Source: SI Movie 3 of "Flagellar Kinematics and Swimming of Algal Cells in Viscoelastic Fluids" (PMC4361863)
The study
The authors film wild-type Chlamydomonas reinhardtii, a green alga with a cell body roughly 10 µm in size and two flagella, each about 10 µm long, at its front end. Cells swim in Newtonian fluids (Ficoll in M1 buffer) or in viscoelastic fluids (dilute polyacrylamide in water), and the authors track the cell body and the flagellar shapes.

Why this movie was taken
It is one of three supplementary movies illustrating how the flagella of swimming cells beat. Cells were held in a thin liquid film about 20 µm thick, so that they swim in plane. Imaging is label-free; the methods state a dark-field microscope (20× or 60×) and a high-speed camera at 600 frames per second. This is a single view of one cell, with no fluorescent marker. The fluid, the magnification and the playback interval of this clip are not stated in the text available, and no clock or scale bar is visible in the frames shown.

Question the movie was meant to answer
How do the flagella of this cell move, and how does the cell body move with them?

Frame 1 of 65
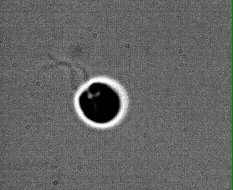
This is a single *Chlamydomonas*, a cell that pulls itself through fluid with two flagella anchored side by side at its anterior pole. Each flagellum is built on a 9+2 microtubule axoneme. Dynein motors slide neighbouring doublets using ATP, and structural constraints turn the sliding into travelling bends. In the breaststroke known from other work, extended flagella sweep backward in a power stroke, then fold and return close to the body in recovery. At this scale viscosity dominates inertia, so the cell advances only because the two strokes differ in shape, and the body is expected to jerk forward and slip back within each beat. The experiment asks how fluid rheology, particularly elastic stress, alters these shapes and the resulting motion; this clip's fluid is not stated.

Here both flagella arise from neighbouring points on one side of the rounded body, marking its anterior, and reach ahead of it. They curve and appear to cross in projection, with their distal parts lying toward the same side. Forward-reaching flagella fit late recovery or the start of a power stroke, but one frame cannot give the phase or show that they are beating. The broad halo hides their basal ends, so the crossing may be simple overlap at different depths.

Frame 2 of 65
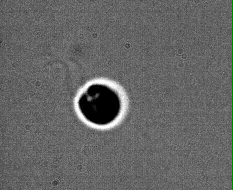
The flagella are changing shape and the cell body is moving with them, so this is an actively beating cell. The body shifts by 3–4% of its diameter, roughly 0.3–0.4 µm if the cell is about 10 µm wide, while the small particles around it stay put, so this is not stage drift. The movement is partly backward, away from the flagella, and slightly more sideways. The anterior notch and internal inclusions turn by about 6°, so the cell also rotates.

One flagellum now extends forward from the anterior and bends over distally into a hook. Its partner is fainter, but the part that can be traced arches the same way beside it, and the crossing seen before is no longer clear. A mirror-image breaststroke would largely cancel sideways force and torque, so the sideways step and the turn suggest that the two flagella are pushing unequally or in the same direction. The nearly inertia-free body then recoils from whatever they push against. Their lower contrast could come from fast movement or tilt out of focus, and one step is too little to name the stroke or its phase.

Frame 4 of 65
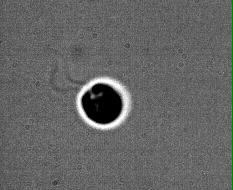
The flagella are forming new bends near their bases, and the body's sideways recoil reverses as they do. The earlier forward-reaching shape with a distal hook is gone. Both proximal segments now leave the anterior pole and lean toward the same flank, and the distal parts curve back the other way, as if dragged behind. That is the pattern expected when dynein-driven sliding starts a bend near the base that has yet to travel tipward.

The body shifts by about 6% of its diameter, roughly 0.6 µm if it is 10 µm wide. It first moves slightly backward, then mostly sideways, away from the flank toward which the flagella lean, and its inclusions turn back by nearly 10°. This fits a low-inertia force balance in which the body recoils against the flagellar sweep.

The two flagella bend in parallel rather than as mirror images, which a breaststroke seen face-on would not do. Out-of-phase beating, a tilted beat plane, or the forward-held undulation known from photoshock remain possible.

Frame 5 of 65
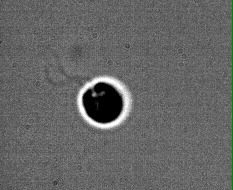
Both flagella are passing their new bends outward toward the tips. In the last frame the curved regions lay close to the anterior pole. Each has now moved forward along its flagellum by roughly 1.5 µm, taking the cell as about 10 µm wide, and the proximal segments behind them have lengthened. This supports the earlier reading of bends starting near the base: dynein activity probably switches progressively along the axoneme, carrying the bend tipward.

The body moves about 3% of its diameter (near 0.3 µm), mostly sideways, away from the flank toward which the flagella lean, with little net forward or backward motion. The anterior notch and internal inclusions shift further than the body outline, suggesting a turn of a few degrees the same way. Two parallel bends would give unbalanced lateral force and torque, which a mirror-image breaststroke largely cancels.

Tipward waves on forward-held flagella fit photoshock-like undulation, but would be expected to push the cell backward, which is not evident here. Tilted or out-of-phase beating remains possible.

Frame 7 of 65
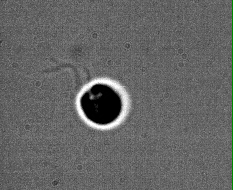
The flagella have reversed their bend at the base: dynein activity has probably switched to the opposite side of each axoneme while the previous bend was still running toward the tip. The proximal segments, which leaned toward one flank, first fold into an S with the new bend close to the body and the old one farther out. They then swing upright and slightly toward the opposite flank, while the old bend largely straightens out distally, leaving a hook.

The body barely moves while the bend forms. It then shifts about 5% of its diameter, roughly 0.5 µm, toward the flank the flagella had leaned to, and its inclusions suggest a few degrees of turn the same way. This reverses the earlier drift, as expected if the nearly inertia-free body recoils from a reversed flagellar sweep.

Alternating bends, nearly parallel in both flagella, strengthen the undulation reading over a mirror-image breaststroke viewed face-on. The backward motion is too slight to establish photoshock, and a tilted beat plane remains possible.

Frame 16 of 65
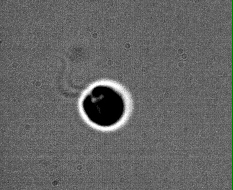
The two flagella keep repeating the same wave, which slowly drives the cell backward. Each axoneme starts a bend near the base, passes it tipward, then starts the opposite bend before the first has left, giving an S; about six frames later, the flagella again lean toward the same flank with distal parts curved forward. They stay nearly parallel throughout, although low contrast briefly hides most of their length.

The body sways sideways by nearly a tenth of its diameter each cycle and its inclusions rock with it. At matching phases one cycle apart it has also retreated by about 5% of its diameter, roughly 0.5 µm, while nearby particles stay put. This net motion was too slight to recognise in the earlier notes, and it now favours backward swimming by undulation.

In other work, calcium entry during photoshock switches the flagella to such a waveform. The trigger here is unknown, and a tilted beat plane could still affect the projected shapes.

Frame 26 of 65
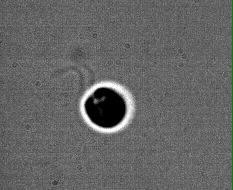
The cell sustains its undulating beat and keeps backing up, so this is a stable swimming mode rather than a brief irregular stroke. Both flagella again start a bend near the base, carry it tipward at roughly 1.5–2 µm per frame for a 10 µm cell, and begin the opposite bend behind it. The cycle still takes about six frames, and the flagella remain nearly parallel.

At matching phases one cycle apart, the body has retreated another 5–6% of its diameter, about 0.5 µm, with little net turn. This repeat strengthens the backward-swimming reading: waves travelling away from the body probably push fluid forward and the cell backward.

Within the cycle, the body recoils opposite to the flagellar sweep by about 11–12% of its diameter, a little more than in the previous beats, while its inclusions rock by nearly 20° and return. Parallel flagella add their lateral forces and torques instead of cancelling them, so much of the motion is side-to-side.

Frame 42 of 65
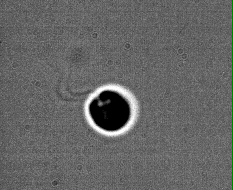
The cell stays in its undulating, backward-swimming mode, with no sign of returning to a breaststroke. About two and a half beats pass, and in the latest the flagella again run through bend, S, upright swing and new basal bend in near-parallel, fading briefly mid-cycle as before. They now lean toward one flank with distal parts curved forward, half a cycle from the last note.

Compared at a matching phase two beats apart, the body has retreated by about a tenth of its diameter, roughly 0.5 µm per beat, with little lasting turn, so the side-to-side rocking nearly cancels while the backward steps add up.

The cycle is slightly longer than six frames. If each frame is one exposure at 600 per second, which is not stated, that is 90–100 Hz, well above the 50–60 Hz typical of breaststroking cells. On that timing, the clip is also much shorter than the usual half-second or so of photoshock, so the persistence fits calcium-triggered reversal but cannot prove it.

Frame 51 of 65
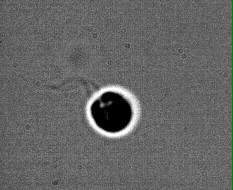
The cell continues its backward-swimming undulation unchanged, so the flagella have held one waveform for the whole clip so far. About one and a half beats pass. The flagella now carry a new bend near the anterior pole while the previous, opposite bend is still leaving distally, so both signs of curvature coexist along each flagellum. This is what dynein activity alternating between sides of the axoneme would produce.

Coordination between the two flagella is clearest here: one frame earlier they overlap almost completely in projection, then separate near their bases while their distal parts stay together. They are bending the same way at nearly the same time, probably helped by coupling at the basal bodies and through the fluid. Antiphase breaststroking, known from *Chlamydomonas* mutants, can also look parallel and run fast [PMC7616080], but the sustained S-shaped waves and retreat fit it less well.

The body sways against the sweep by only about 6% of its diameter, the weakest sway so far, yet its inclusions still rock by about 20°. The strength of lateral recoil therefore varies between beats that look alike. At closely matching phases one beat apart the body has retreated about 4% (0.4 µm), consistent with earlier steps.

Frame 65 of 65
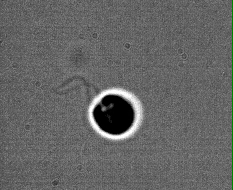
The cell ends the clip still swimming backward with the same undulating beat. About two more beats pass: each axoneme starts a bend near the base, carries it tipward as a hook, and follows it with the opposite bend, forming an S and then an arch. At matching phases two beats apart, the body has retreated about 8% of its diameter (0.4 µm per beat) with only a few degrees of lasting turn, so the waves keep pushing it tail-first.

The body makes its widest sway of the clip here, about 13% of its diameter, while the beat period and the rocking of about 20° hold steady.

The near-base sweep after the arch takes only about two of the roughly 6.4 frames per beat. The middle of the flagella nearly vanishes then, probably from motion blur, though tilt could add.

In the final frame the flagella separate along their distal halves and converge again near the tips, so their coupling is close but not perfect. No switch into or out of this mode was seen, so a calcium-dependent reversal like that of photoshock remains the best fit, its trigger unknown.

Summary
This *Chlamydomonas* swims backward by undulating two forward-held flagella. Dyneins bend each 9+2 axoneme by sliding its doublets, and activity probably alternates between the two sides of the axoneme. Bends start near the base and run toward the tip, with the opposite bend following (frames 4–7). The waves probably push fluid away from the anterior, so the nearly inertia-free cell moves the other way.

The body rocks through ten cycles of 6.4 frames each, with no pause. From frame 1 to 65, the same phase ten beats apart, the body retreats by roughly 45% of its diameter (about 4–4.5 µm for a 10 µm cell), with only a small lasting turn. That averages 0.4–0.5 µm per beat, but single beats range from about 0.2 to 0.7 µm. If frames are consecutive at 600 per second, the beat is about 94 Hz and the clip lasts about 0.11 s. That timing is not stated, but the two companion clips make it plausible: their breaststroking cells take about 9 and 11 frames per beat, which at 600 per second would be 55–65 Hz, close to the usual breaststroke.

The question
The flagella beat nearly in parallel, carrying alternating bends tipward instead of making mirror-image breaststrokes. Frames 4–7 show bend initiation, travel and reversal; frames 42, 51 and 65 show the same mode persisting. The body recoils sideways against each flagellar sweep, rocks by about 20° and returns, and keeps a small backward step. Comparing frames 1, 16, 42 and 65 against stationary particles shows the retreat. Both companion cells instead advance flagella-first, the steadier one by more than a quarter of its diameter per beat, so the retreat here belongs to this beat and not to the recording.

The movie answers the question clearly for the type of motion, but only partly for the mechanics. Absolute speed and frequency are uncertain, and the flagella look longer than the body, so a true diameter below 10 µm would shrink every micrometre value. Faint phases and tilt hide parts of the waveform, and one cell in an unstated fluid cannot show an effect of elasticity.

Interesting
1. *Wild-type cells are expected to breaststroke, yet this one undulates throughout.* In other work a calcium-dependent symmetric waveform drives backward swimming after light or mechanical shock, and also arises spontaneously [PMC11621555]. The mode is fairly certain here; its trigger is unknown. Record its onset after light steps, under red light, with calcium chelated, and in *ppr2* or *ppr3* mutants, which cannot swim backward because they lack the flagellar calcium current [PMC6208428].

2. *The flagella stay close in phase, but separate distally and reconverge in frame 65.* Their coupling could combine basal-body fibres with flow between neighbouring flagella. I am confident of near-synchrony, less so of the lapses, because depth is unresolved. Track phase at higher magnification, in fluids of different viscosity and in mutants with defective basal-body fibres, such as *vfl3*, choosing cells with two flagella because their number varies in that mutant [PMC7267773].

3. *The body sways by about 10% of its diameter per half-beat (5–13%) but retreats only 4–5% per beat.* Parallel beating may spend much of its work on lateral recoil, which mirror-image strokes largely cancel: the steadier companion cell sways sideways by only about 3%. The ratio is fairly certain; the energetic cost is inferred. Calculate forces from traced flagella, and compare breaststroking and undulating episodes of one cell in Newtonian and viscoelastic fluids.

